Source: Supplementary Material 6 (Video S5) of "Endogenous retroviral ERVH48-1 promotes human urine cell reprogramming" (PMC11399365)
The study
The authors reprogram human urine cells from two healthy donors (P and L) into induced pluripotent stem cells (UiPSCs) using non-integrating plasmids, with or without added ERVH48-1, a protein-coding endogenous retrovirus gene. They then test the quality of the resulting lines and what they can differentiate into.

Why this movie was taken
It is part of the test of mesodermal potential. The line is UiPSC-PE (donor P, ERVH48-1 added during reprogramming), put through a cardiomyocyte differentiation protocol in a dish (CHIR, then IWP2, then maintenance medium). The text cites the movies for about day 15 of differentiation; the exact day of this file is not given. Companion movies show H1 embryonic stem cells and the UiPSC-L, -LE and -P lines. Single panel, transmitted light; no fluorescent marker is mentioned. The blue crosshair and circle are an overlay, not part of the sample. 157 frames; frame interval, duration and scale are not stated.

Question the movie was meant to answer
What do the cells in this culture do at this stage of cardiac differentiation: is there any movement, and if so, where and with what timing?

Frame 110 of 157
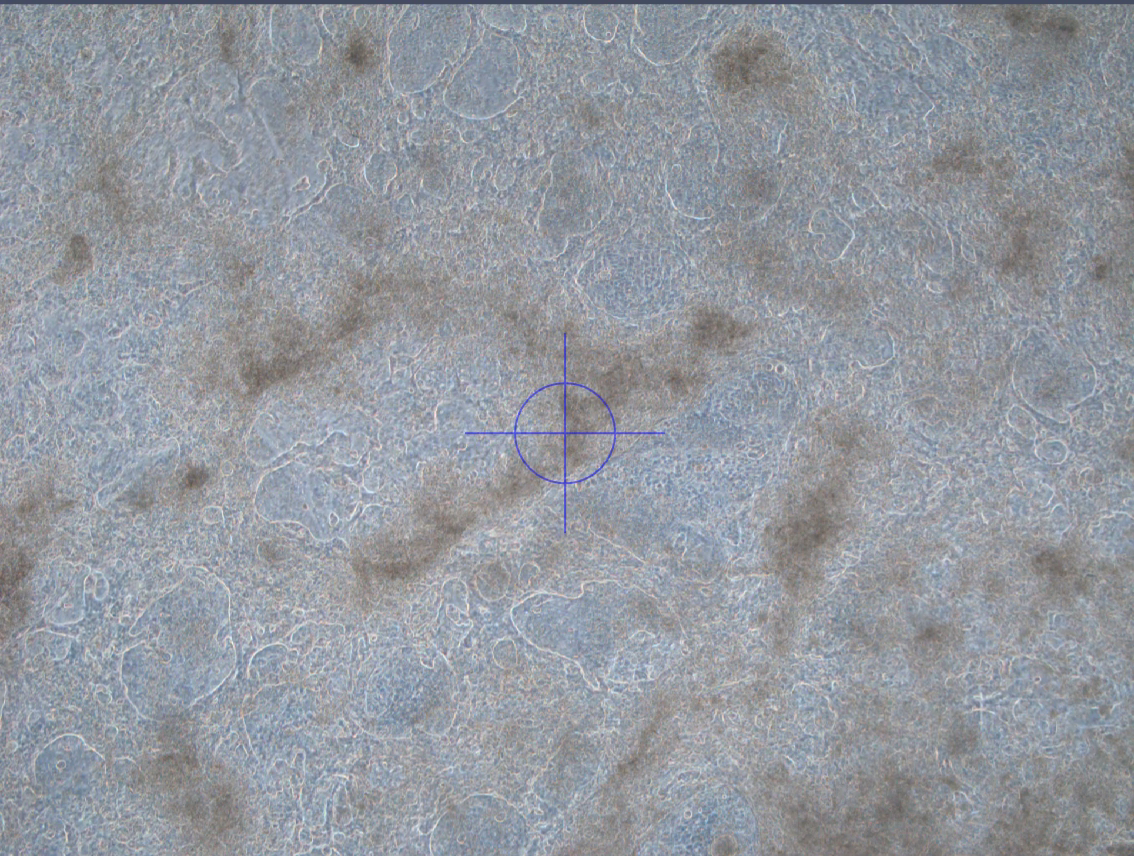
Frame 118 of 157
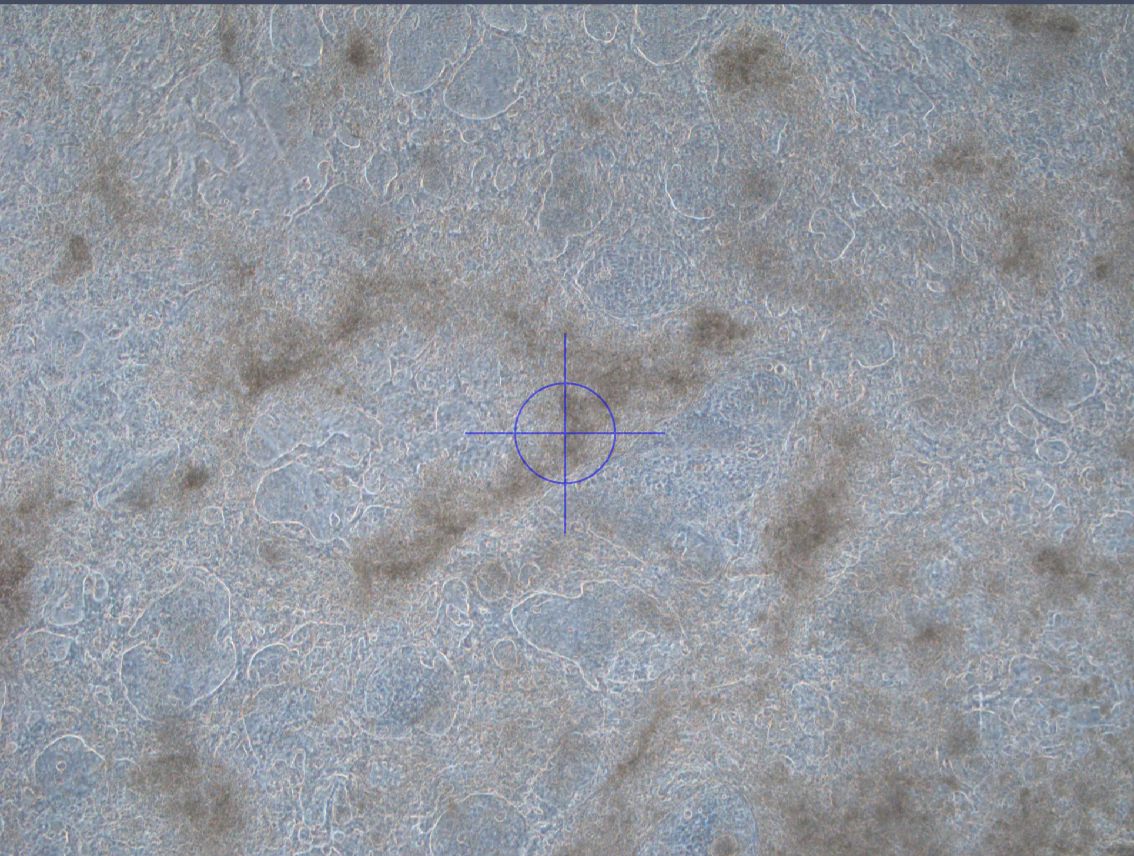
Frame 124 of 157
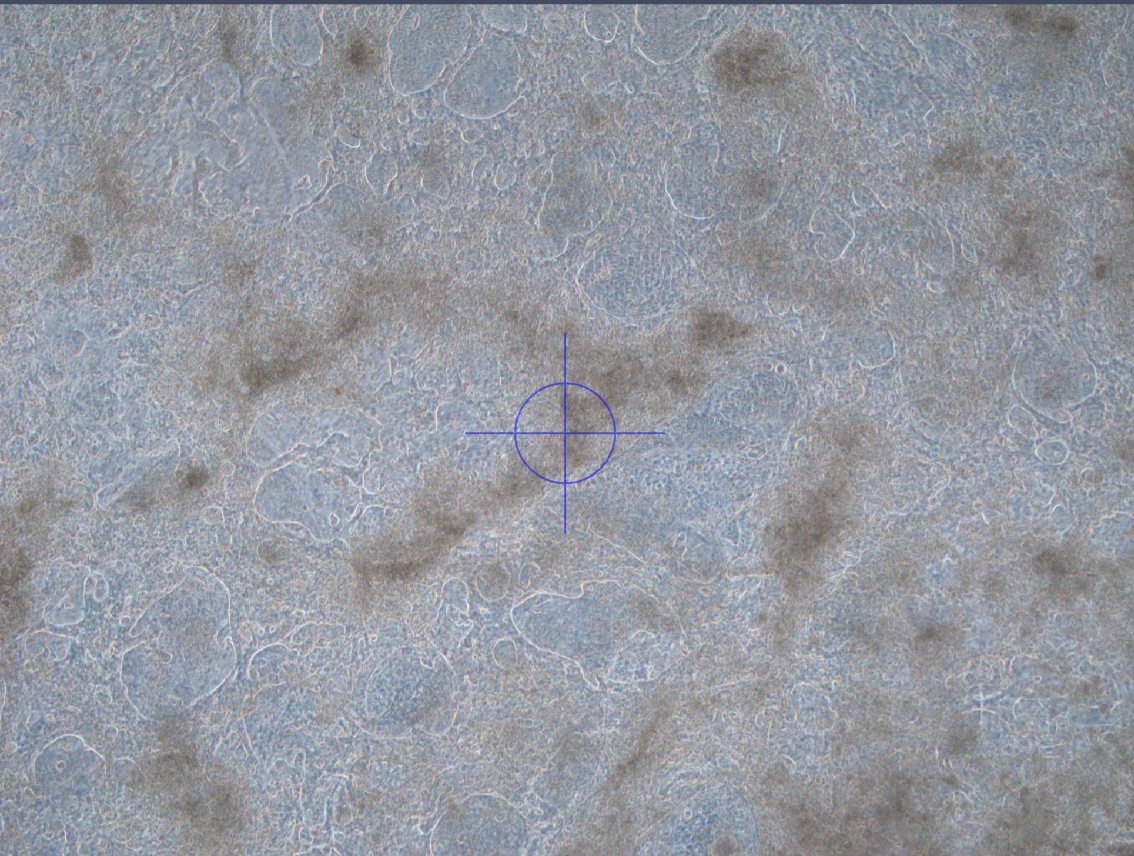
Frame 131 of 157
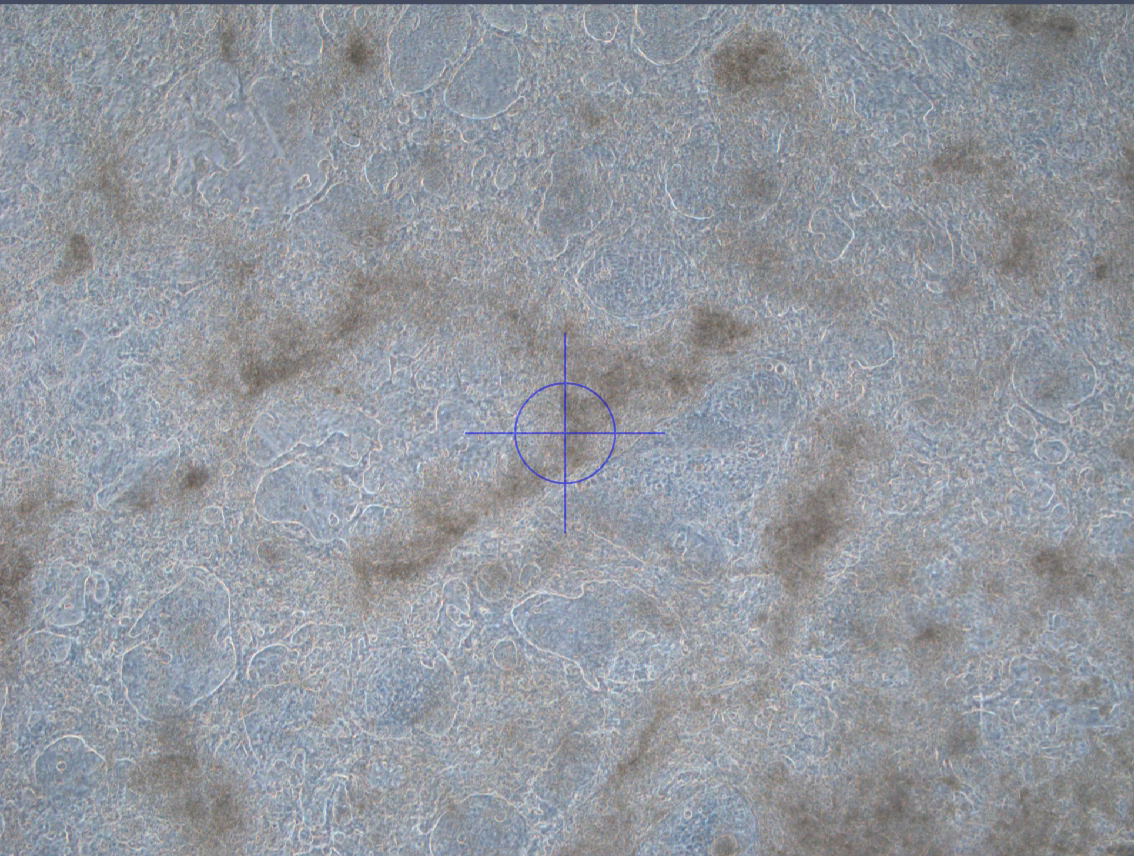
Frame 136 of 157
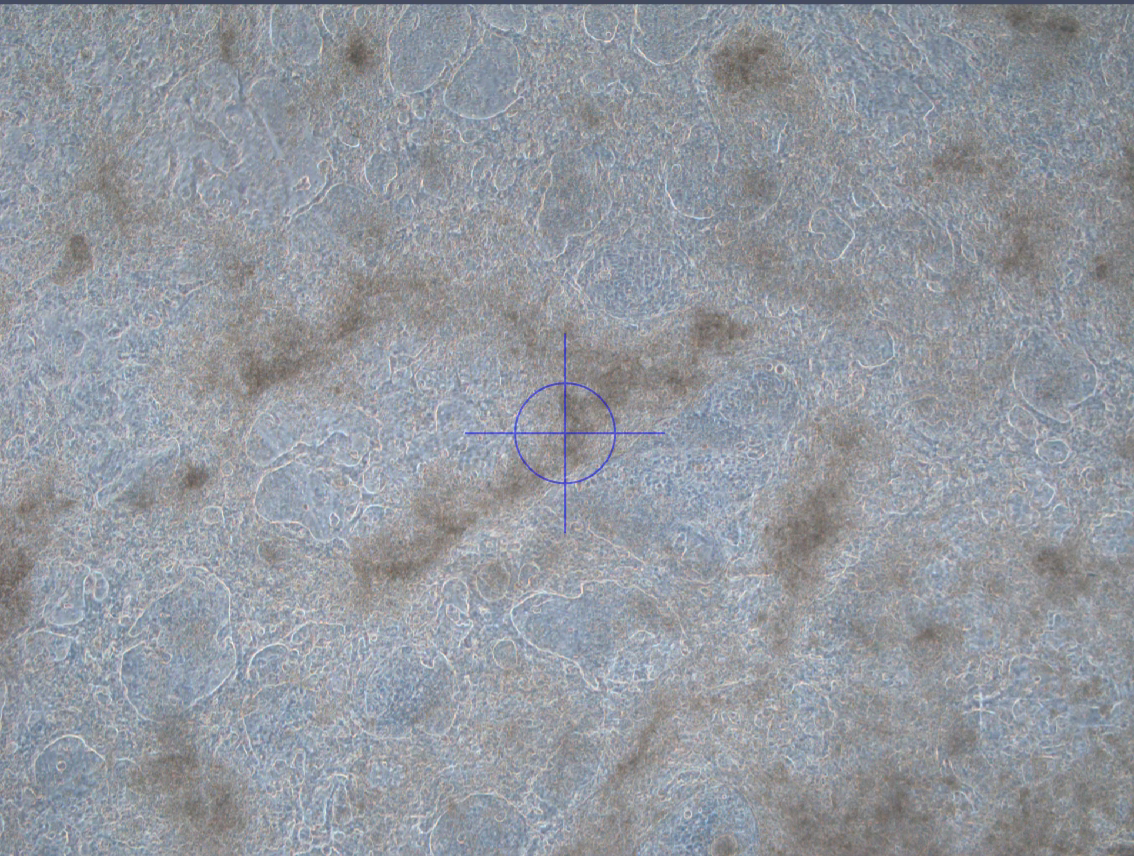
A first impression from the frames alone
The clump beyond the lower arm switches to the outer region's rhythm, about 10 frames behind it. The noted clump onsets are about frames 17, 41, 67, 90, 112-113, 130 and 148, so its intervals are about 24, 26, 23, 22, then 17.5 and 18. The last two match the period beyond the ridge (about 17.4). Outer onsets at 103, 120 and 138 each precede a clump onset by about 9-10 frames, whereas earlier lags varied (about 2, 8, 16 and 5). The notes propose a second pacemaker. The matching period and steady lag suggest another reading: the faster outer rhythm captured this clump after both regions fired together near frame 103, perhaps by a path outside the view. A faster pacemaker normally captures slower tissue once a path conducts, so the apparent independence of the two regions may have been breaking down. The caveat is that the frame-112 onset also fits the usual cord wave, leaving only two clearly early beats. A new local pacemaker with a similar period by chance remains possible.

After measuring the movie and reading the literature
Strip of heart cells drops its slow rhythm
In one movie of lab-made human heart cells, a strip of a slowly beating patch drops that patch's rhythm and begins beating at nearly the pace of a faster neighbouring patch, but whether the neighbour drives it or a new pacemaker has appeared cannot be decided.

What cannot be shown comes first: the film does not tell us what made the tissue change rhythm. It holds one event, in one movie, with two short intervals at the clump, and it records movement rather than voltage.

The change itself is real. The sheet has two beating domains: the left one, with the dark cord, contracts every 23-24 frames, and the right one every 17.5. The lower-left clump follows the left domain for four intervals (23.8, 25.7, 22.5, 21.4), then beats after 15.9 and 18.2 frames. Such short intervals are very unlikely if it had kept the cord's rhythm. It had trailed the tissue above by about 2 frames; it now precedes it by 7. Against the outer region its lag, formerly 2-11 frames, stays at 11.3, 10.1 and 10.5.

The clump is part of a larger strip. Of 40 lower-left tiles, 25 end fast, none stays slow and 15 cannot be read; of 112 tiles above, none becomes fast. The new movement appears near x 420-540 around frame 93 and reaches the clump by 130. From x312 to x60 it travels left in 15 of 15 late row-beats.

The evidence about the driver is divided. The faster region is adjacent, the periods are close and three lags are steady, so capture by the outer rhythm remains the leading explanation at about 50%. But the wave does not simply walk in from the fast side: x480 moves before x648 in 13 of 15 late row-beats. My earlier draft claimed a continuous visible route, and I withdraw it. The reader's suggestion of a path outside the view fits better, just below the frame. The lag also grows slightly at all three strip sites tested, and a simulated unrelated focus gives an equally steady clump lag in 11% of runs. A new pacemaker near the lower edge is therefore a serious rival, about 38%. Passive pulling is less likely, since local strain rises at two places in the strip while outer strain does not, although it falls at x80.

None of the four companion movies shows two rhythms, so nothing can be said about the cell line or the added gene. The source text passages, Fig. 5 and the supplement report only that cells contracted.

Fast cells pacing slower neighbours is long known (PMC517946), and activation sites in monolayers can shift (PMC4452796). What is left as new is modest: an unlabelled view of a partial switch, restricted to one strip, within a human stem-cell-derived sheet.

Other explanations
1. New pacemaker at or below the lower edge near x 400-500 with a similar period, about 38%. FOR: late beats lead there, and the late waveform appears there first (frame 93); lag to outer drifts. AGAINST: the period match would be a coincidence.
2. Passive pull by neighbours, about 7%. FOR: only motion is measured; the clump waveform match falls from 0.98 to about 0.8 and strain at x80,y770 falls from 10-11 to 8-9 (x1e-3). AGAINST: local strain rises at x200 (13 to 20) and x441 (9 to 15) while outer strain stays near 11-13, and the motion travels.
3. Cord pacemaker sped up, about 3%. AGAINST: 0 of 112 tiles above the strip became fast.
4. File timing or tracking artefact, about 2%. AGAINST: neighbouring rhythms undisturbed and two timing methods agree.

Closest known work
Nearest: PMC517946 (opened at passages). Its introduction says a fast-beating group of heart cells can pace a contiguous sheet; its experiment shows rat myocytes synchronising after contact. Same: one rhythm adopted by neighbouring tissue. Differs: microchannels, few cells, 90 min. Left as new: a switch within one human iPSC-derived sheet, confined to a strip, in a few beats.
PMC8178324 (opened at passages): joined clusters, slower rhythm results. Same: competing rhythms. Differs: here the new rate is the faster.
PMC4452796 (opened at passages): rat monolayers with several shifting activation sites. Same: site changes, which also fits the new-focus rival. Differs: species and substrate.
PMC12900431 (opened at passages): human iPSC-CM spheroids entrained by imposed pacing. Same: entrainment. Differs: driver is experimental.
PMC5684290 (not opened, abstract only): in a model the more stable cell sets the pace; here the outer region is both faster and steadier.

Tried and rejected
The integrated arrival map suggested continuous right-to-left travel at y about 650-730; beat-by-beat lags did not support it, so that reading is withdrawn. Lags from x872 to x648 in single late beats have inconsistent sign and are not used. The earlier direction test from x360 to x60 at y730 had mixed early signs (-1.4, +1.4, -0.2, +0.1). Strain maps were patchy, phase maps sign-ambiguous, and some principal-axis onsets doubled. Fifteen of 40 strip tiles gave no clear late interval.

